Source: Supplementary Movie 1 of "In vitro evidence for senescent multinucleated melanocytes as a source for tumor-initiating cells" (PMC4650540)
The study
The authors switch on the melanoma oncogene N-RAS 61K in cultured mouse melanocytes (melan-a line) with doxycycline and follow the cells for weeks. Earlier work showed that this oncogene drives these cells into senescence, often with several nuclei per cell.

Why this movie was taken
To follow individual multinucleated cells after prolonged oncogene expression. Cells were transiently transfected with one plasmid encoding two markers: histone 2B-eGFP (green, nuclei) and membrane-targeted mCherry (red-purple, shown as magenta, membranes). They were plated on glass coverslips and filmed after 16 days of doxycycline. Single panel, 100-fold magnification. Brightness may differ between cells because of transient transfection. The legend states 17 h of filming, one picture every 15 min, playback at 7 fps; the file's 136 frames do not match this (about 68 expected), so the real frame interval is uncertain. No clock is visible in the first and last frames. Scale bar 50 µm.

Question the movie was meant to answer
What do multinucleated cells and their nuclei do during the filming period?

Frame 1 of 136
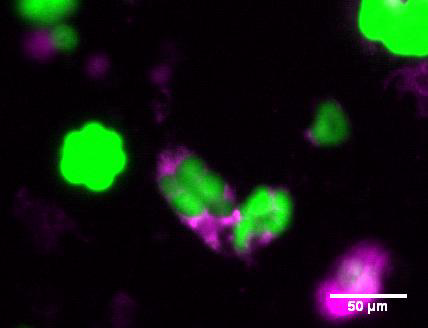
These melanocytes have spent 16 days under N-RAS 61K, and several now carry many nuclei in one cell body. Normally a melanocyte copies its DNA once, separates the chromosomes on a bipolar spindle and splits its cytoplasm, giving two cells with one nucleus each. Sustained RAS signalling first pushes cells to proliferate, then to arrest; in human melanocytes oncogenic N-RAS switches on both the p53 and p16/Rb pathways [PMC2806033], and this movie reports neither. In fibroblasts under H-RAS, followed live, most multinucleated senescent cells came from failed mitosis and only a few from fusion or from interphase nuclei breaking up [PMC4562906], so failed division is the likeliest origin here too, though it is not filmed. Histone 2B-eGFP marks chromatin and membrane mCherry marks cell surfaces and internal membranes, so the movie can test whether these cells stay arrested, die, or re-enter division, and how their nuclei are shared out.

At the start, the central cell packs about five rounded, overlapping nuclei into a cluster roughly 45 µm long. Its neighbour holds several nuclear lobes in a horseshoe, and a bright membrane strand runs from the central cell to it, so whether they are separate or still joined is unclear. A third cell's scalloped chromatin outline suggests many crowded nuclei, but saturation hides their borders. The central cell's smooth, rounded nuclei fit interphase, with no obvious mitotic figures; one frame cannot show whether arrest is permanent.

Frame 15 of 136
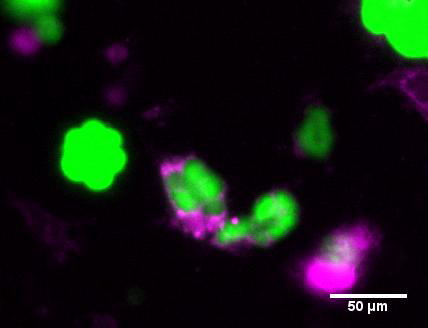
The multinucleated cells are rearranging their nuclei without dividing. In the neighbour, the horseshoe gradually opens: one nuclear lobe shifts about 8 µm toward the central cell's membrane-rich end while the rounded main group edges the other way, leaving a narrower, dimmer stretch of chromatin signal between them. The histone label stays smooth, with no condensed chromosomes or metaphase plate, so this looks like interphase nuclear movement rather than anaphase. Microtubule motors and actomyosin forces, coupled to the nuclear envelope, probably pull the nuclei as the cell changes shape.

The bright membrane strand between the pair thins and parts: its swollen tip is left as an isolated round spot beside the neighbour's lobe, while the central cell's membrane-rich end shortens and breaks into brighter spots. That fits an adhesion or tether drawn out and broken as the central cell's edge retracts, although the tip could also be a midbody remnant held at an old bridge. No clear boundary separates the pair around the lobe, so it could be travelling within one shared cytoplasm or with a separate cell. The strongly membrane-labelled cell nearby also reshapes, so arrest, if present, has not stopped motility. The scalloped cell barely changes.

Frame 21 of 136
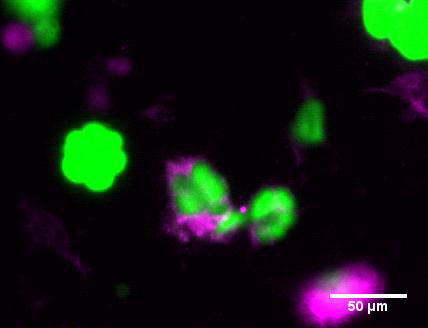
The neighbour's lobe nearly separates from its main group and then begins to reconnect, without mitosis. The chromatin signal joining them thins sharply in the first half of the interval, falling to less than a third of the lobe's brightness, then recovers to about half while the lobe settles against the membrane-rich end of the central cell. The renewed link meets the bright upper nuclei rather than the dimmer arm that joined the lobe before, so the nuclei are probably turning and sliding past one another. Both parts keep smooth, uncondensed chromatin, so this is not anaphase. Traction from cell edges moving apart, or cytoskeletal pulling on the nuclear envelope, probably draws the lobe out. The link may be a stretched nuclear lobe, a chromatin bridge left by an earlier faulty division, or partly blurred signal from nearby nuclei.

Membrane mCherry around the lobe now blends with the central cell's, so the lobe may be passing into that cell or may simply lie against it; no membrane furrow resolves this. The bright membrane spot left by the broken strand stays in the gap and moves with the neighbour.

The strongly membrane-labelled cell stretches into two lobes, then becomes compact again and moves away by roughly 20 µm, showing active motility rather than completed division.

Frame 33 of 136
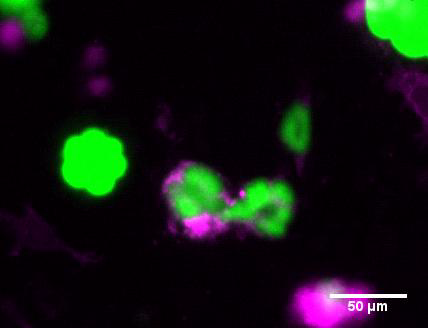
The neighbour's nuclear lobe rejoins its main group instead of being partitioned off. The link keeps thickening early in this interval until its chromatin signal approaches that of the lobe itself, and the lobe then stays as a tapered extension of a ring-like nuclear cluster with a darker centre. The near-separation was therefore reversible. The lobe's withdrawal from the central cell's membrane-rich end favours it belonging to the neighbour, although overlap in projection could still hide a shared cytoplasm.

Chromatin stays uncondensed, so this still looks like interphase movement. Nuclei probably shift elastically as opposing pulls from microtubule motors and actomyosin change; the taper suggests that the lobe is squeezed or under tension. The ring could reflect nuclei gathering around a shared microtubule-organising centre, which these markers do not show.

Thin membrane signal becomes clearer between the pair beside the persistent bright spot, suggesting a contact or a remaining bridge rather than a completed cleavage. The nearby cell with one visible nucleus reshapes that nucleus while moving, but the scalloped cell keeps its outline.

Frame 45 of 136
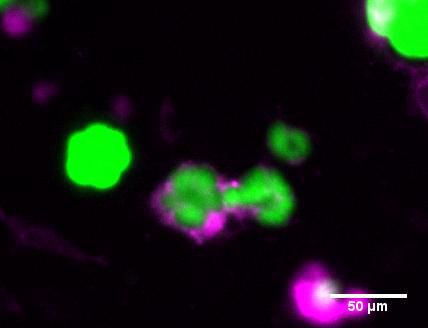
The pair now looks more like two nuclear clusters joined by a cytoplasmic bridge. The neighbour's tapered lobe rounds into a small bead of chromatin by about the middle of this interval, then stays between the clusters, still joined to its own group by a short neck. Membrane mCherry runs along both sides of the bead, as expected if it sits inside a narrow bridge; that weakens the earlier preference for two separate cells, though a closely apposed cell border remains possible. The bead could be a small nucleus or a nuclear lobe relaxing as tension falls. Its smooth chromatin again argues against mitosis.

The central cell's nuclei settle into a rosette around a dimmer centre, probably arranged by microtubules around clustered centrosomes. Its membrane-rich patch shifts toward the bridge, suggesting membrane traffic or cortical flow.

The single-nucleus cell withdraws its thin processes as its nucleus rounds from an elongated shape, consistent with loss of cytoskeletal tension. Its nucleus keeps a dark centre, perhaps a nucleolus, with no condensed chromosomes visible.

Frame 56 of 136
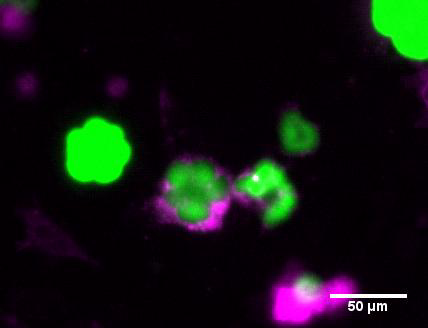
The pair is drawing apart, with each nuclear group gathering on its own side. The bead of chromatin stretches into a tapered arm, then is pulled back into the neighbour's cluster, whose ring opens into a hook. Late in the interval the bridge narrows to a faint membrane contact. Each side now has its own membrane mCherry rim, so the shared-cytoplasm reading I favoured last time is weaker: two cells in contact, or joined by a very thin bridge, fit better. Without condensed chromosomes or a spindle-like arrangement, this is not a mitotic division; crawling in opposite directions or cortical contraction probably separates them, and earlier reversals warn against calling it final.

The bright membrane spot travels about 14 µm with the retracting arm and ends over the neighbour's nuclei. That suits a vesicle being carried inward, though an inherited midbody remnant could do the same.

The central cell's rosette spreads into clearer lobes, showing that its nuclei remain distinct. The strongly membrane-labelled cell spreads into two lobes again.

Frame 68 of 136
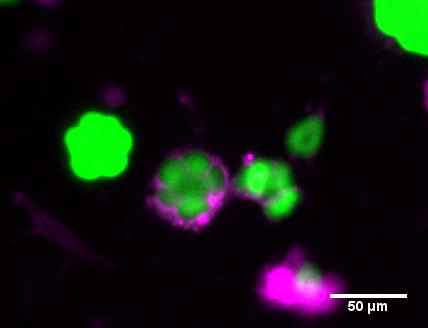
The neighbour is separating one nucleus, or a large nuclear lobe, from the rest of its cluster, still without mitosis. The hook's arm narrows at its base early on, then becomes an oval body against the main group, with faint membrane signal at the cleft by the end. Its chromatin stays smooth, so cytoskeletal forces are probably reshaping interphase nuclei; the cleft could be internal membrane or an infolding cell surface, and earlier reversals make partitioning uncertain.

The pair's separate membrane rims persist, with only a faint contact between them. The central cell rounds up as its membrane-rich patch breaks into spots along the rim, probably through edge retraction and rising cortical tension. Its rosette holds, but the dimmest nucleus, on the side facing the neighbour, becomes outlined by membrane signal: this nucleus stands slightly apart, yet stays inside the cell's rim.

The bright membrane spot moves outward to the neighbour's edge and ends on a small projection, so inward vesicle transport no longer explains its path. A particle held at the surface fits better, either membrane left from the strand that once joined the pair or a midbody remnant. The single-nucleus cell becomes tapered again, with a thin process at its tip.

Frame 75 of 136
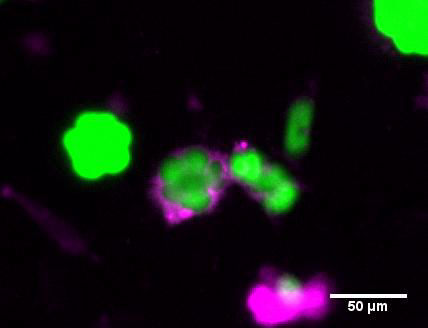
The neighbour is lining its nuclei up in a row instead of pinching one off. The cleft I described last time fills in as the cluster straightens: the outer lobe comes into line with a dimmer middle nucleus, and the brighter nuclei shift several micrometres toward the central cell. The separation was therefore again reversible, and smooth chromatin still argues against mitosis. The cell body has probably elongated, with microtubules and actomyosin spreading the nuclei along its new axis.

This shift presses the neighbour against the central cell, and membrane mCherry thickens between them. Renewed contact fits better than completed separation, but it does not show fusion. The bright spot rides along on the neighbour's edge, supporting surface attachment.

The central cell keeps its rosette while its membrane-rich patch gathers into a blunt point on the side away from the contact, either a new protrusion or a retracting tail. The single-nucleus cell's nucleus stretches into a rod, from about 29 to 38 µm, probably squeezed by an elongating cell body.

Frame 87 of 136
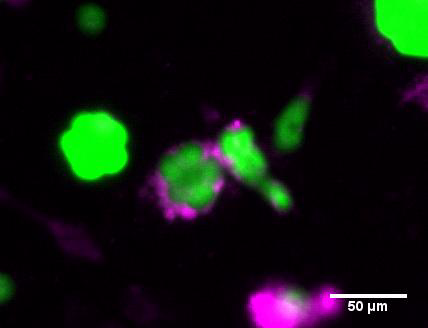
The neighbour is pulling most of its nuclei toward one end and leaving a small chromatin body trailing at the other, again without mitosis. Its row first tapers, then the rear mass shrinks from about 20 µm across to a bead about 9 µm wide, joined to the main group by a thinning neck; most of the rear chromatin has been drawn forward. The bead shifts only about 5 µm while the front, carrying the bright membrane spot, advances about 15 µm along the central cell. An anchored rear and a crawling front would explain this stretching, with actomyosin and microtubules moving the nuclei forward. The bead could be a small nucleus or a drawn-out lobe; smooth chromatin, the persisting link and earlier reversals argue against calling it partitioned.

The central cell keeps its rosette, but its blunt membrane point withdraws into spots or small blebs along the rim, favouring a retracting edge over a new protrusion. The strongly membrane-labelled cell extends a side lobe on a narrow neck, with no sign of division. The single-nucleus cell's rod tapers toward its process. Two other labelled nuclei enter from outside the field, so neither is a new daughter.

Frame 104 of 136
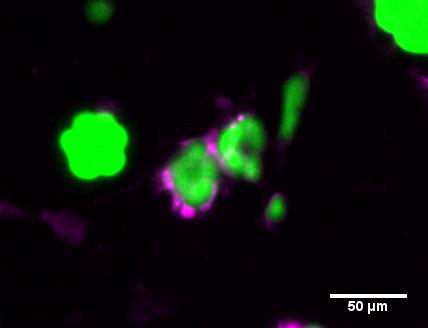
The neighbour sheds a small nucleated body without mitosis. The trailing bead's neck thins and its chromatin link disappears about a third of the way through. The bead rounds up, held by a faint membrane thread, while the main nuclei draw back into a horseshoe. That thread then fades, and the bead moves several micrometres farther, leaving a gap of roughly 15 µm. Opposing traction probably stretched the tether until it broke, with actomyosin pulling the remaining nuclei together.

The bead's chromatin stays smooth and uncondensed, and membrane mCherry extends beyond it as a short tail. This suggests a small cell with its own cytoplasm, although a nucleus-containing fragment is possible and its viability is unknown. Unlike the earlier reversals, this gap persists, but a very thin bridge could escape detection.

The single-nucleus cell's nucleus lengthens to about 45 µm, and a faint membrane process extends from it toward the bead, so contact or a link between them remains possible. The central cell keeps its rosette but narrows. The strongly membrane-labelled cell migrates largely out of view.

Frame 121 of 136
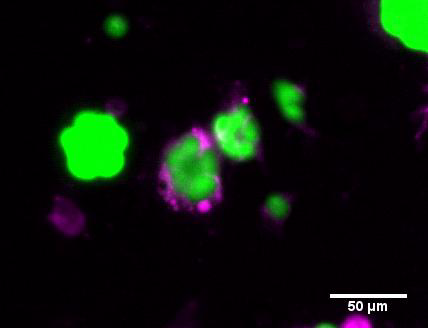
The shed body now behaves like a small separate cell. Its oval chromatin relaxes into a smooth, round nucleus about 16 µm across, and membrane mCherry surrounds it with short projections, suggesting that it is spreading on the glass. Its chromatin neither fragments nor condenses, so it shows no sign of apoptosis, though longer survival is unknown.

The parent neighbour first stretches its nuclei into a wedge pointing at this body, with a faint membrane thread at the tip, so a residual tether may have outlasted the break I described. Late in the interval the wedge recoils into a compact ring, widening the gap to about 25-30 µm. Loss of a last attachment, followed by actomyosin contraction, would explain this quick change.

The single-nucleus cell withdraws its process from the shed body, weakening the idea of a link. Its nucleus shortens to nearly 30 µm and becomes indented, probably as stretching eases. The central cell's rosette opens a notch filled by membrane, perhaps endosomes or Golgi, but keeps its nuclei together.

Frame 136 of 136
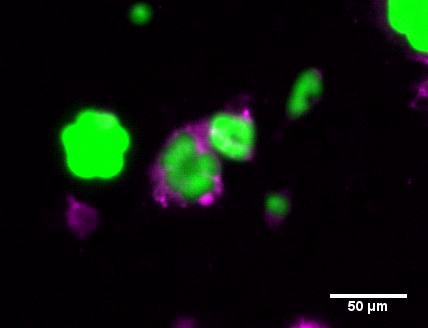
The shed body remains a separate small cell to the end of filming, supporting nuclear partitioning without mitosis as a lasting outcome here. Its round, smooth nucleus stays 25-30 µm from the parent neighbour with no visible tether, while its membrane mCherry gathers on one side, probably as it shifts its protrusions. Whether it survives long term or can divide remains unknown.

The neighbour keeps its remaining nuclei in a compact ring and settles against the central cell, whose dense membrane patch spreads into a broad sheet filling the space between them. This suggests a lamella or flattening cell edge rather than only the endosomes or Golgi I proposed, and still does not prove fusion. The bright spot is drawn toward the neighbour's nuclei as the edge retracts.

The single-nucleus cell swings its nucleus round and moves roughly 10 µm away, ending elongated with a faint trailing process, consistent with repolarised migration. The central cell's rosette stays undivided, so shedding is not universal among these cells.

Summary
Sixteen days of N-RAS 61K have left several melanocytes with many nuclei in one body, probably after failed cytokinesis, faulty mitosis or fusion, none of which was filmed. All 136 frames differ: if they span 17 h, one frame is about 7.5 min, but at the stated 15 min they would span 34 h. Early on, a membrane strand between the central cell and its neighbour parts (frames 1-15). The neighbour repeatedly deforms its nuclear cluster: a lobe nearly separates at frame 18, is reconnecting by 21 and rejoins by 33, stretches and returns by 56, and forms a cleft by 68 that closes by 75. Around frame 87 (about 11 h, or 21 h at 15 min) a small chromatin body trails on a thin neck. The chromatin link fades out by about frame 95, and a remaining membrane thread is lost by about 120, when the gap widens from about 12 to 28 µm. The body then rounds up, carries its own membrane mCherry, and stays apart through 136. Histone 2B-eGFP shows no chromosome condensation or metaphase plate in these cells. Opposing traction and actomyosin contraction probably drive the separation. The central cell keeps its rosette, and the scalloped cell barely changes.

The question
The movie answers this partly. One multinucleated cell, the neighbour, rearranges its nuclei and sheds a small nucleated body without visible mitosis (frames 68, 87, 104, 121 and 136). The outcome is asymmetric: the body carries roughly an eighth or less of the histone label shared with its parent, an upper limit because the parent is partly saturated. That label stays nearly constant after separation, so the body neither loses nor breaks up its chromatin while filmed. This resembles the budding of small mononuclear cells from polyploid cells described after irradiation [PMC8334289]. The central cell remodels its shape but keeps its nuclei together (frames 1, 68 and 136), and the scalloped cell is too saturated to resolve individual nuclei. One shedding event does not establish how common this is, nor whether this body received a complete nucleus, stays viable or escapes senescence. The paper's Supplementary Movie 2, taken after 27 days, shows a budded cell that later divides, so proliferation is possible for some such cells but was not tested for this one. A very thin bridge could remain undetected.

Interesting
1. The shed chromatin stays linked to the parent by a narrowing strand before separating (frames 82-93). It could be a lobe of a connected nucleus or a chromatin bridge, so the small cell might inherit an incomplete genome. Confidence is moderate for the link, low for its nature. Lamin imaging, DNA-damage markers and single-cell sequencing would test this.

2. The central cell holds its nuclei in a rosette around a dimmer centre from about frame 45 onward, while the neighbour's cluster keeps changing. Clustered centrosomes might anchor the rosette and oppose shedding. Confidence is high for the arrangement, low for the cause. Centrosome and microtubule labelling, with nocodazole or dynein inhibition, would test it.

3. A bright membrane spot begins as the swollen tip of a strand from the central cell, is left behind when that strand parts (frames 1-15), and then stays with the neighbour, often on its edge (frames 33, 68, 87 and 136). It could be membrane passed from one cell to the other, or a midbody remnant from an earlier division that joined them. Confidence is moderate for the origin in the strand, low for its identity. MKLP1 or CEP55 staining of the filmed cell would discriminate.

